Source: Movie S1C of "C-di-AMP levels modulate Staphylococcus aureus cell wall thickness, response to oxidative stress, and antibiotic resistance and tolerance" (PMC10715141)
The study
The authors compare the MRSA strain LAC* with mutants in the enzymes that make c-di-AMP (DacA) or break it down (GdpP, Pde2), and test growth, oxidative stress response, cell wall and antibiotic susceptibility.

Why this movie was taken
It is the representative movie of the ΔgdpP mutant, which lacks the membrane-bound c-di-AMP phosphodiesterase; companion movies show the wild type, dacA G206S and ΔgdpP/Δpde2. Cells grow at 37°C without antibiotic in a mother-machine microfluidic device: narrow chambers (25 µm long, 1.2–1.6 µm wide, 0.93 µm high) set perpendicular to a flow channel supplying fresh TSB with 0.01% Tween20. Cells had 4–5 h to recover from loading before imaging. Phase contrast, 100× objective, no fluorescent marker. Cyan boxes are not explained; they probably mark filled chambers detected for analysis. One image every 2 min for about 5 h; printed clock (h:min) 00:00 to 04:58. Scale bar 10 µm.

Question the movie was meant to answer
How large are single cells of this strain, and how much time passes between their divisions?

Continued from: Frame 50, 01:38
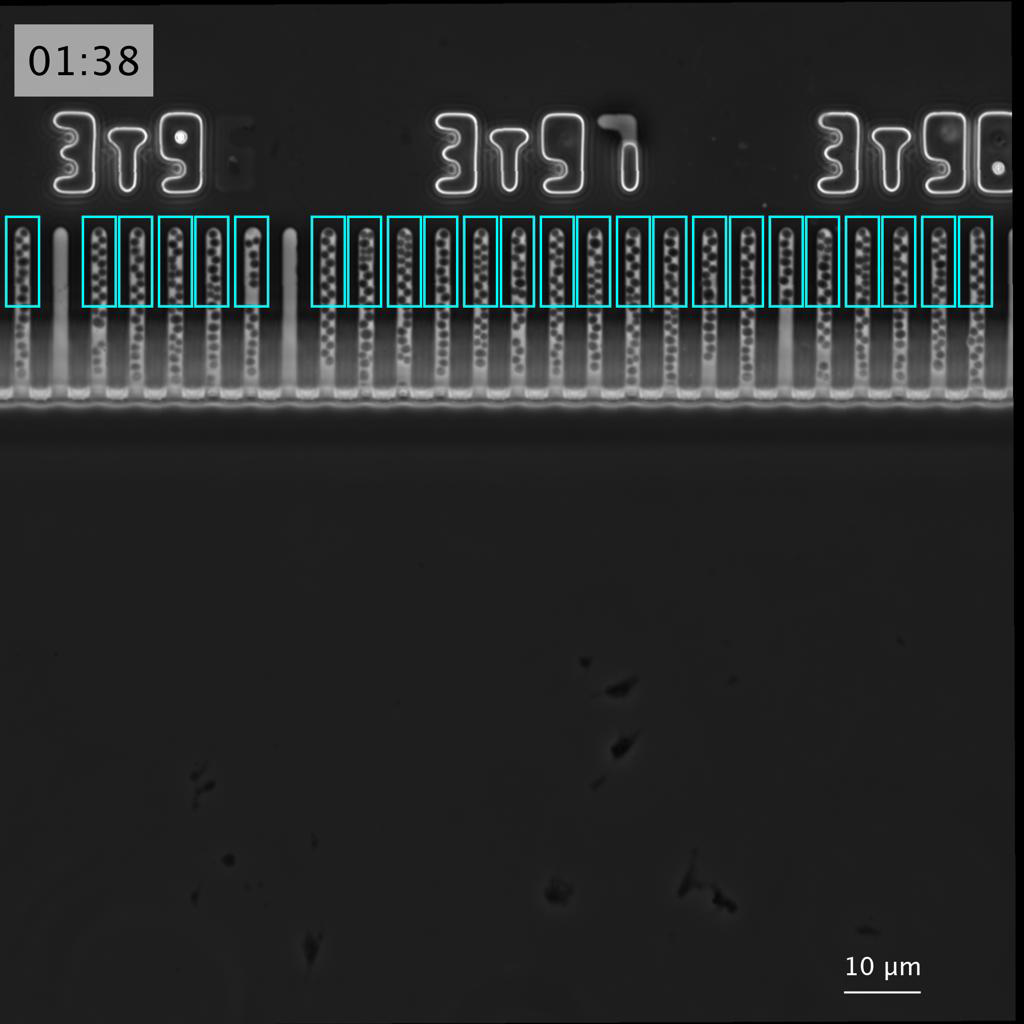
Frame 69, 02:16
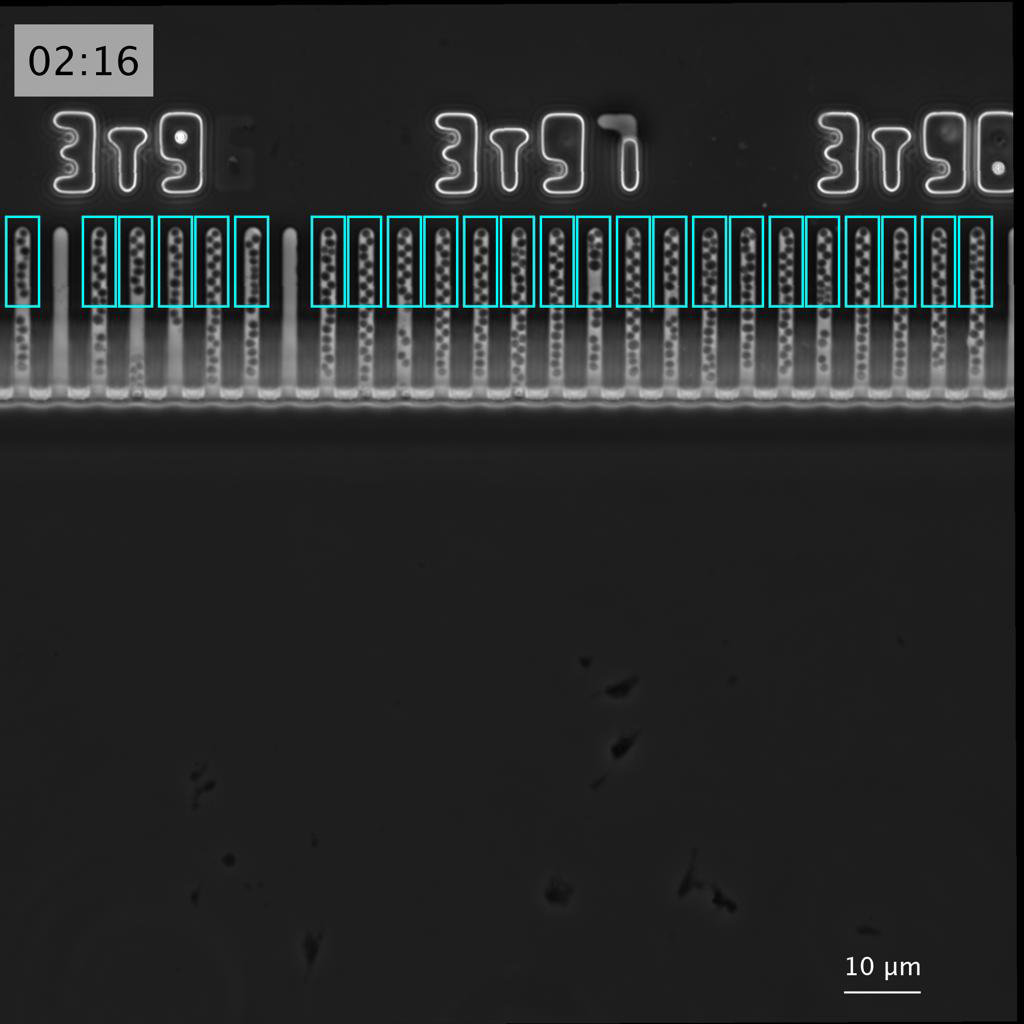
The ΔgdpP mutant completes a second full generation in the right-hand chamber reseeded by four cells. The eight daughters born there by 01:20 stay whole until 01:42, then all split between 01:44 and about 01:56, giving sixteen. Their cycle lasts about 30 minutes, and no cell had to be lost or gained. The column changes little while they enlarge, then reaches past mid-chamber by 01:50 and close to the mouth soon after, because daughters rearrange when they separate. Closed-end cells elsewhere mostly repeat at 22–30 min. The two empty chambers remain empty.

Losses continue alongside. The chamber near the right edge has lost its outer cells by 01:50 but reaches outward again by 02:04, probably partly by loosening. In a left-hand chamber one cell swells visibly from 01:58 to 02:10 and is gone at 02:12, when everything outside it has slid toward the mouth; it may have lysed or been swept out, but either way the column breaks where it sat. Right of the middle, a full column opens by 02:10. Two large cells, about 1.6 µm wide, sit at the inner edge of the gap, outside four small newborn cells at the closed end. Most cells remain intact.

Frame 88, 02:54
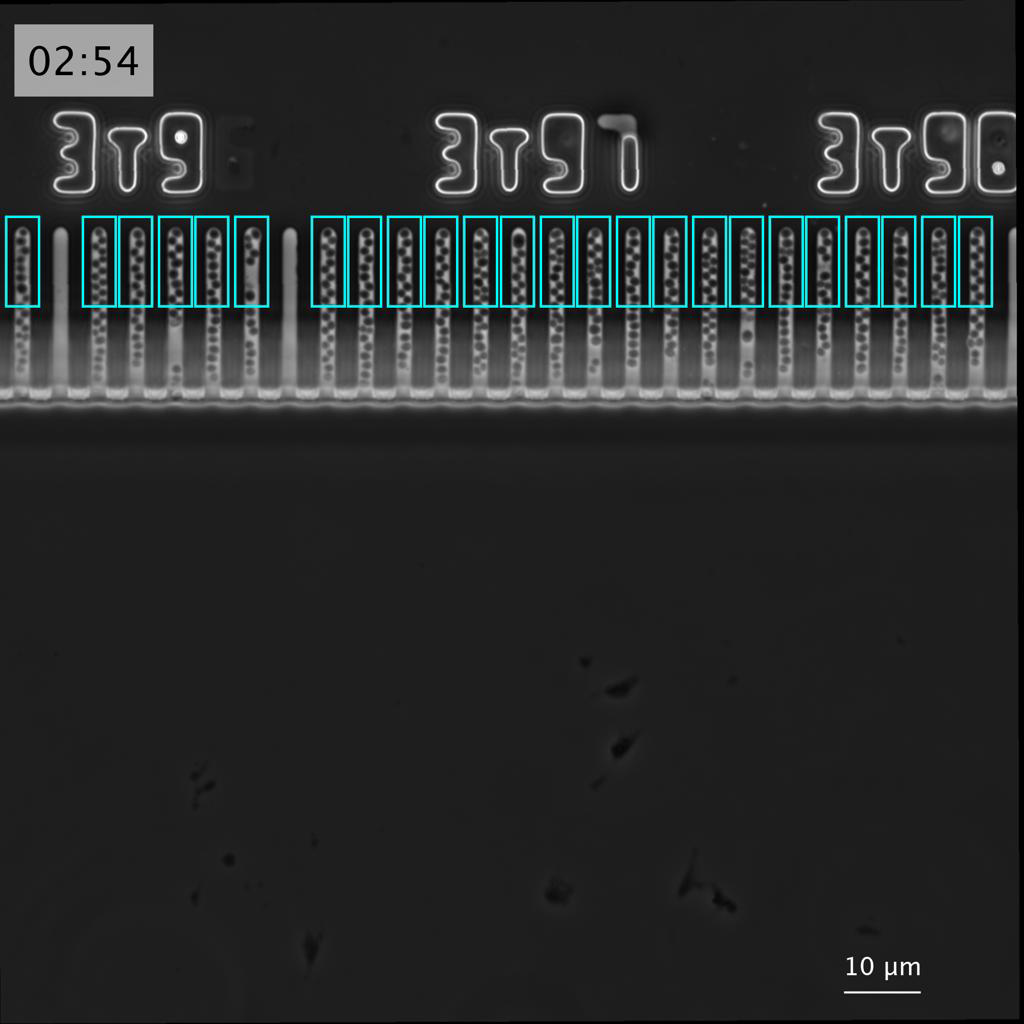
The ΔgdpP mutant keeps cycling between loss and regrowth. Its clearest regrowth is in a left-hand chamber, where eight cells filling about 9 µm at 02:16 reach about 18 µm by 02:54. The closed-end cell there splits at 02:12 and again at 02:38, 26 minutes apart, so 38 minutes covers about one and a half cycles, and the doubling in length understates the births because new cells pack two abreast and some leave. The two empty chambers remain empty, still favouring local division.

Right of the middle, each of the two large cells splits between 02:24 and 02:26, giving a row of four large daughters. They were therefore large dividing cells, not unresolved pairs. Near the middle, another large cell sits at a closed end. It has not split since at least 02:20, while the ordinary cells beside it have divided, and is about 1.6 µm wide by 02:54. In a right-hand chamber a third broad, dark cell spans most of the width by 02:54. Division is thus delayed in a few cells only.

Losses continue: one right-hand column is missing its outer cells at 02:36, then reaches outward by 02:42, too fast for division alone. A left-hand column has also broken open by 02:54.

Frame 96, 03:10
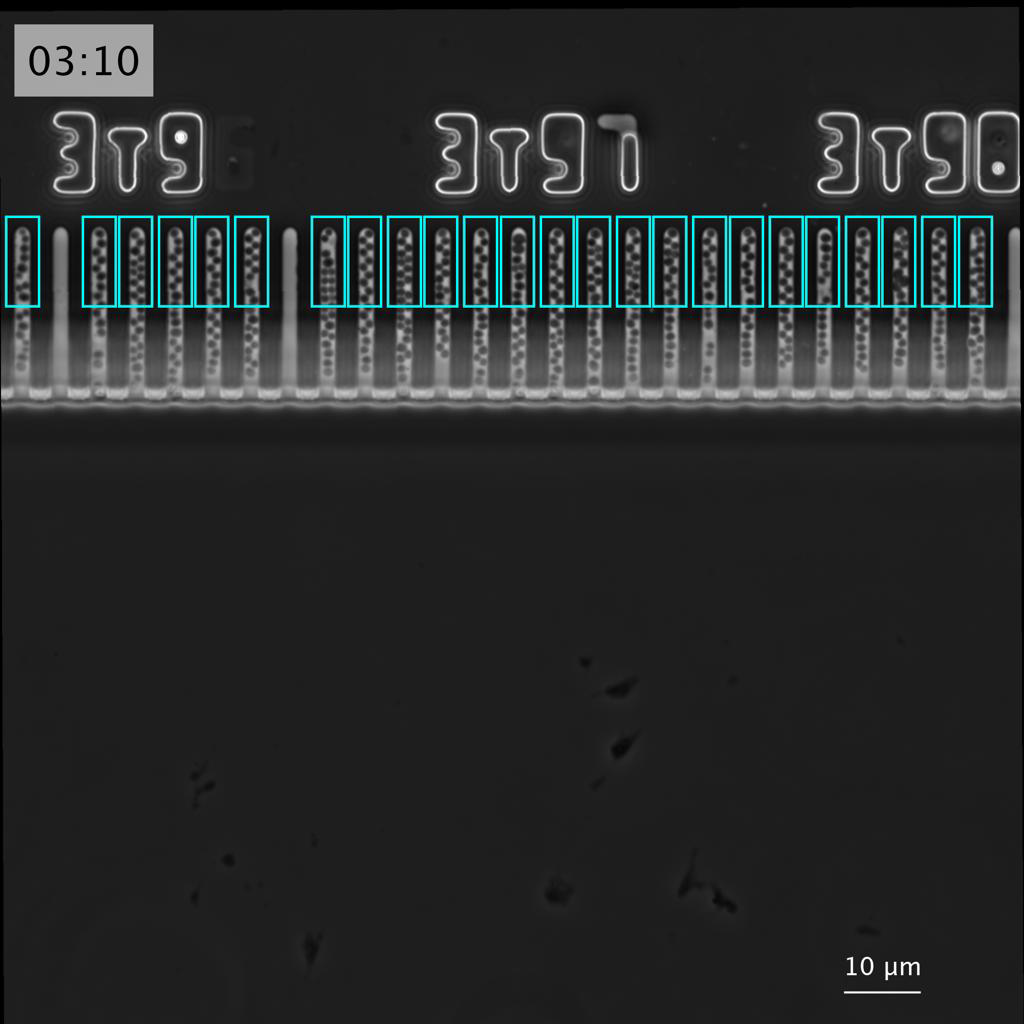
The large cell at the central closed end is dividing at last. It lengthens along the chamber from about 03:00, shows a waist from 03:06 and forms two large lobes by 03:10, at least 46 minutes after it was last seen as a newborn could be. Its ordinary neighbours complete a cycle in about 26 minutes, so this cell is both swollen and slow, but not unable to divide. In a right-hand chamber, the broad dark cell that spans the width becomes irregular in outline and moves outward with the column.

Ordinary cells keep dividing in near synchrony where they share recent ancestors. In a left-hand chamber, most inner cells are large and in single file at 03:00, and lie as small pairs two abreast by 03:04–03:06.

Sixteen minutes allows about 50% growth at this cycle, enough to supply most of the cells that close the left-hand gaps by 03:10, with some sliding. Right of the middle, though, one column packed to its mouth at 02:56 thins to an outer gap by 03:04 and extends outward again by 03:08, which is too quick for regrowth and mainly rearrangement. The two empty chambers remain empty, and most cells stay dark and intact.

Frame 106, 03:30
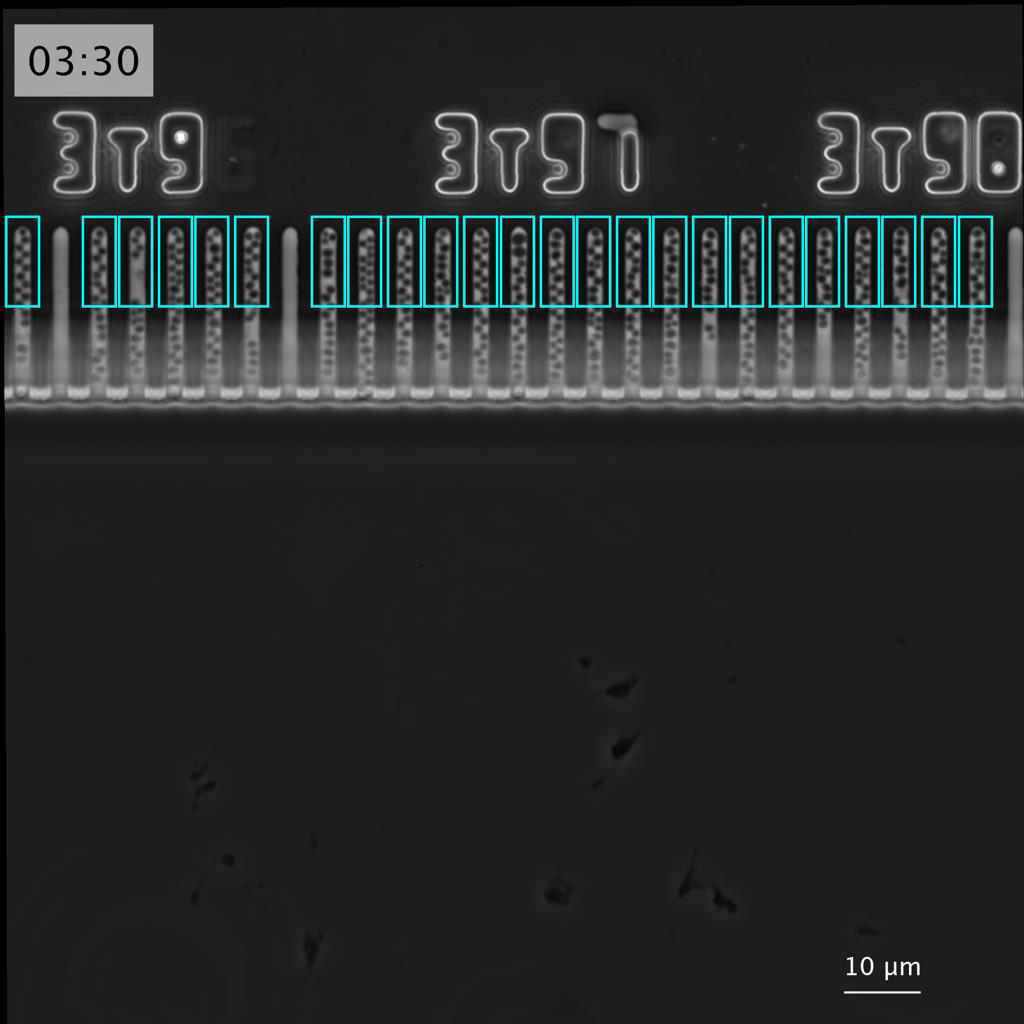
Two probable lysis events now break columns in the mutant. In a left-hand chamber a dark cell present at 03:24 is replaced at 03:26 by a pale, rounded body of similar size, and a gap opens around it with cells on both sides. In a right-hand chamber, the broad irregular cell fades between 03:16 and 03:18 to a pale remnant, leaving an opening with two large, dark cells behind it; these are still whole at 03:30. Loss of the cell body would explain both the fading and the sudden break, though only phase contrast reports it. Lysis stays rare: most cells remain dark.

At the central closed end the two large daughters of the slow cell separate and widen until each spans the chamber, while ordinary cells outside them keep dividing. Large size is therefore inherited here, at least for one generation.

Right of the middle, one column thins near its mouth from 03:14 and is cut back to little more than its inner half by about 03:20. It stays short until 03:30, although ten minutes should add about 30%, so growth is partly taken up by closer packing. The right-hand column that lost its broad cell sheds outer cells at 03:26. The empty chambers stay empty.

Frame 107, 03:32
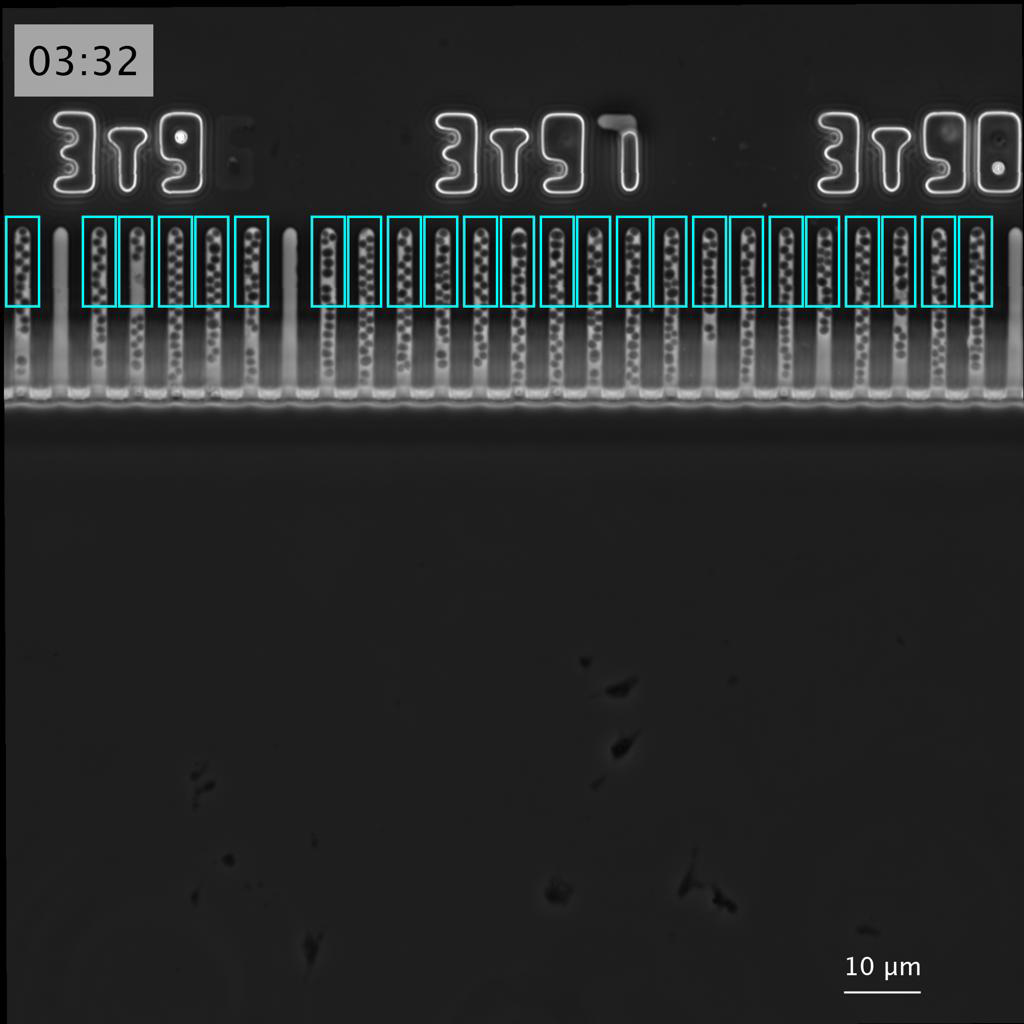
The ΔgdpP mutant keeps shuffling and shedding outer cells in these two minutes. In the left-hand chamber with the deep gap, the few closed-end cells hold their place while the inner edge of the outer block lies 1–2 µm nearer the mouth. The block's outer end does not advance, so its cells have packed closer together or a few were lost. This widening supports passive sliding, since growth of the deep survivors would narrow the gap.

A faint, smudged object remains in that gap. It lies close to where a dark cell turned into a pale, rounded body at 03:26, so it is probably the ghost of that cell, and its collapse would have helped open the column. It now looks less round, as an emptied wall might.

Elsewhere, two nearby columns lose a little at their outer ends. Right of the middle, the two shortened columns stay short, as expected when only about 5% growth fits into two minutes of a 26-minute cycle.

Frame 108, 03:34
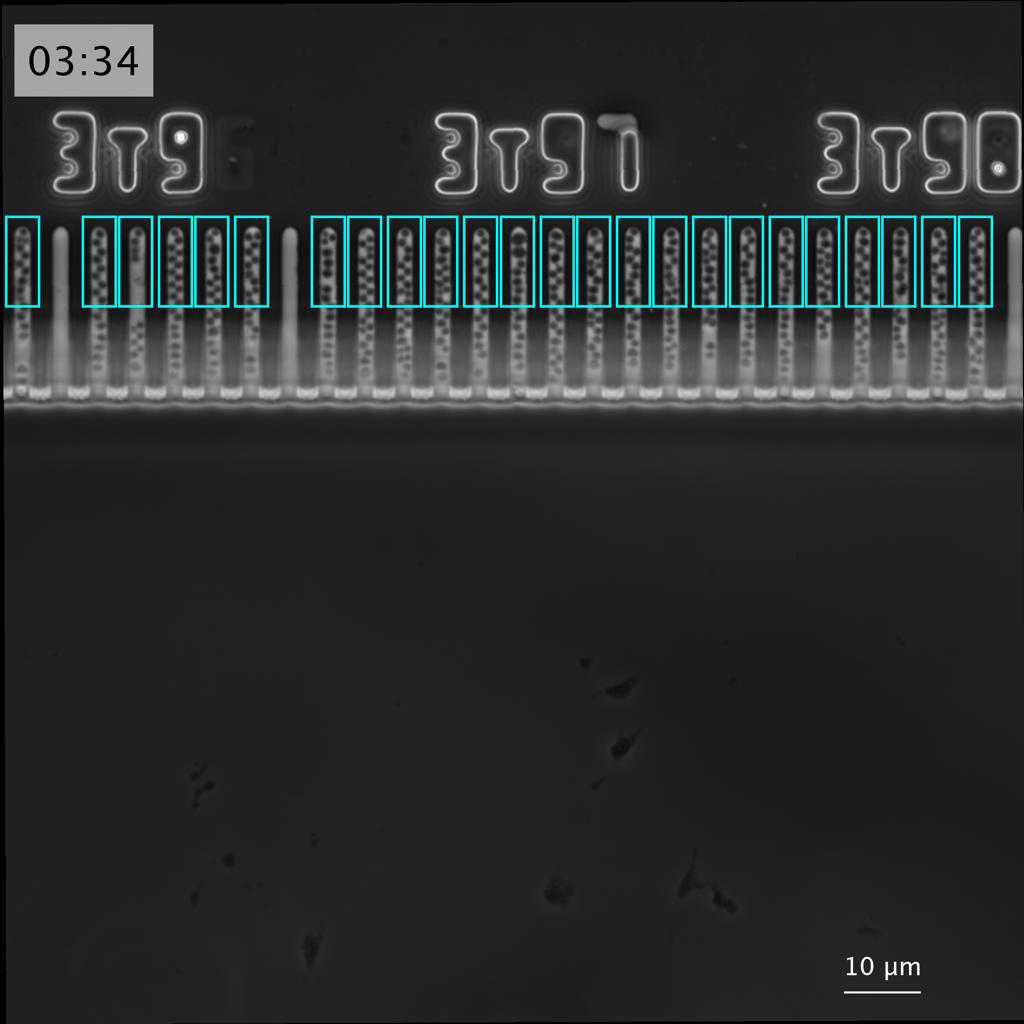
The ΔgdpP mutant's outer cells are again being shed and rearranged faster than division could move them. Right of the middle, the end of one shortened column separates, and a touching pair now lies about 2 µm nearer the mouth with open medium behind it. In two minutes growth should add only about 5%, so Brownian motion or local flow probably carried the pair. They may be sisters joined by uncut wall, or simply neighbours.

The other shortened column extends by about one cell width, and the column nearest the right edge reaches slightly further out. Several others end 1–2 µm deeper, from loss of outer cells or closer packing. These opposite shifts show no coordinated growth step.

In the left-hand chamber, the deep gap stays open and the probable ghost remains in it. The central large pair is unchanged. The empty chambers stay empty and most cells look intact. A slight loss of focus softens outlines here, so new splits are hard to score in this frame.

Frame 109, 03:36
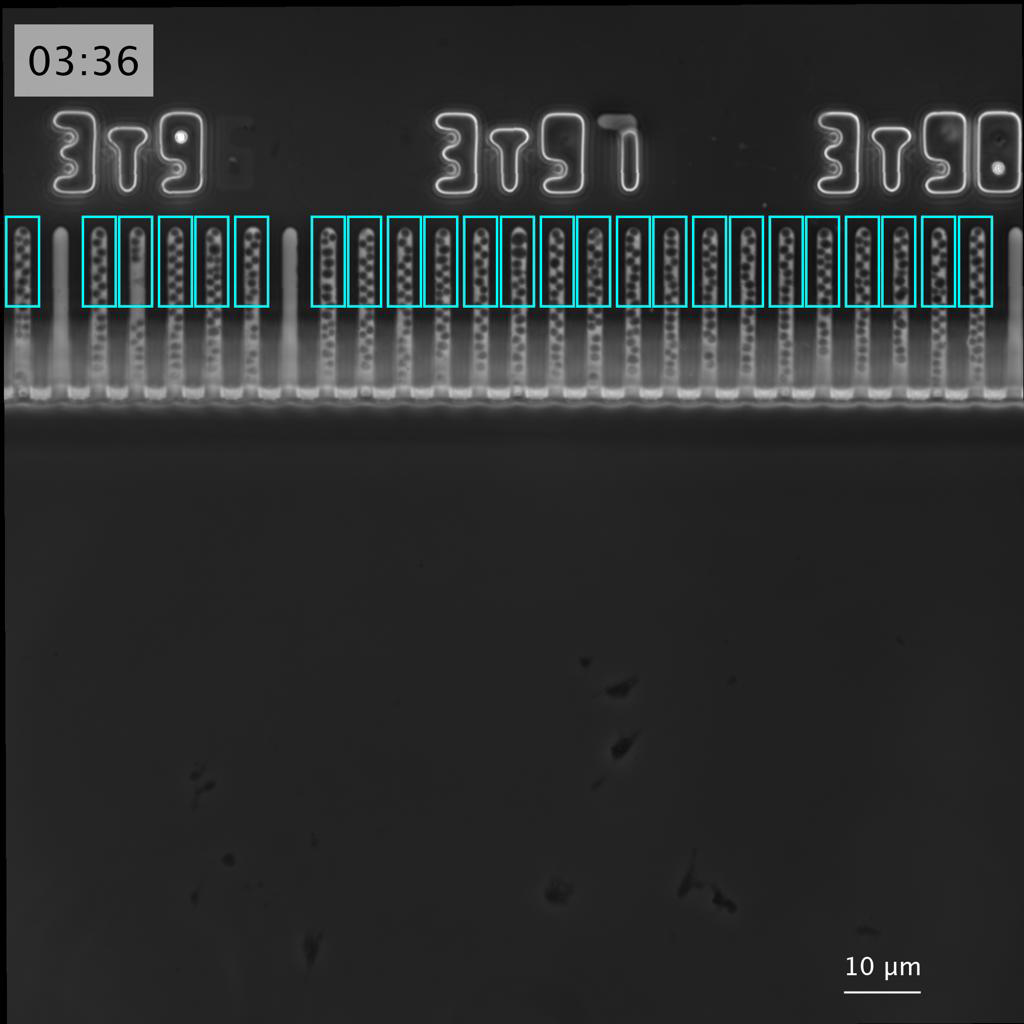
The ΔgdpP mutant's two shortened columns, right of the middle, now extend toward their mouths, but too far for growth alone. The main group in one reaches about 2 µm further out, narrowing the gap behind its detached pair, which has itself moved about 1 µm outward with its cells still touching. The other column advances by a similar distance. At a 26-minute cycle, growth adds only about 5% in two minutes, less than 1 µm over columns this long, so loosening and sliding probably supply the rest. The pair's cohesion still allows uncut sister wall.

In a neighbouring chamber, a single outer cell now lies apart from its column, closer to the mouth, and may be the next to be shed. The left-hand chamber keeps its deep gap: its four or so closed-end survivors have not yet split, so nothing has refilled it. The large, dark cells in the right-hand chamber still show no clear split, though outlines are slightly soft in this frame.

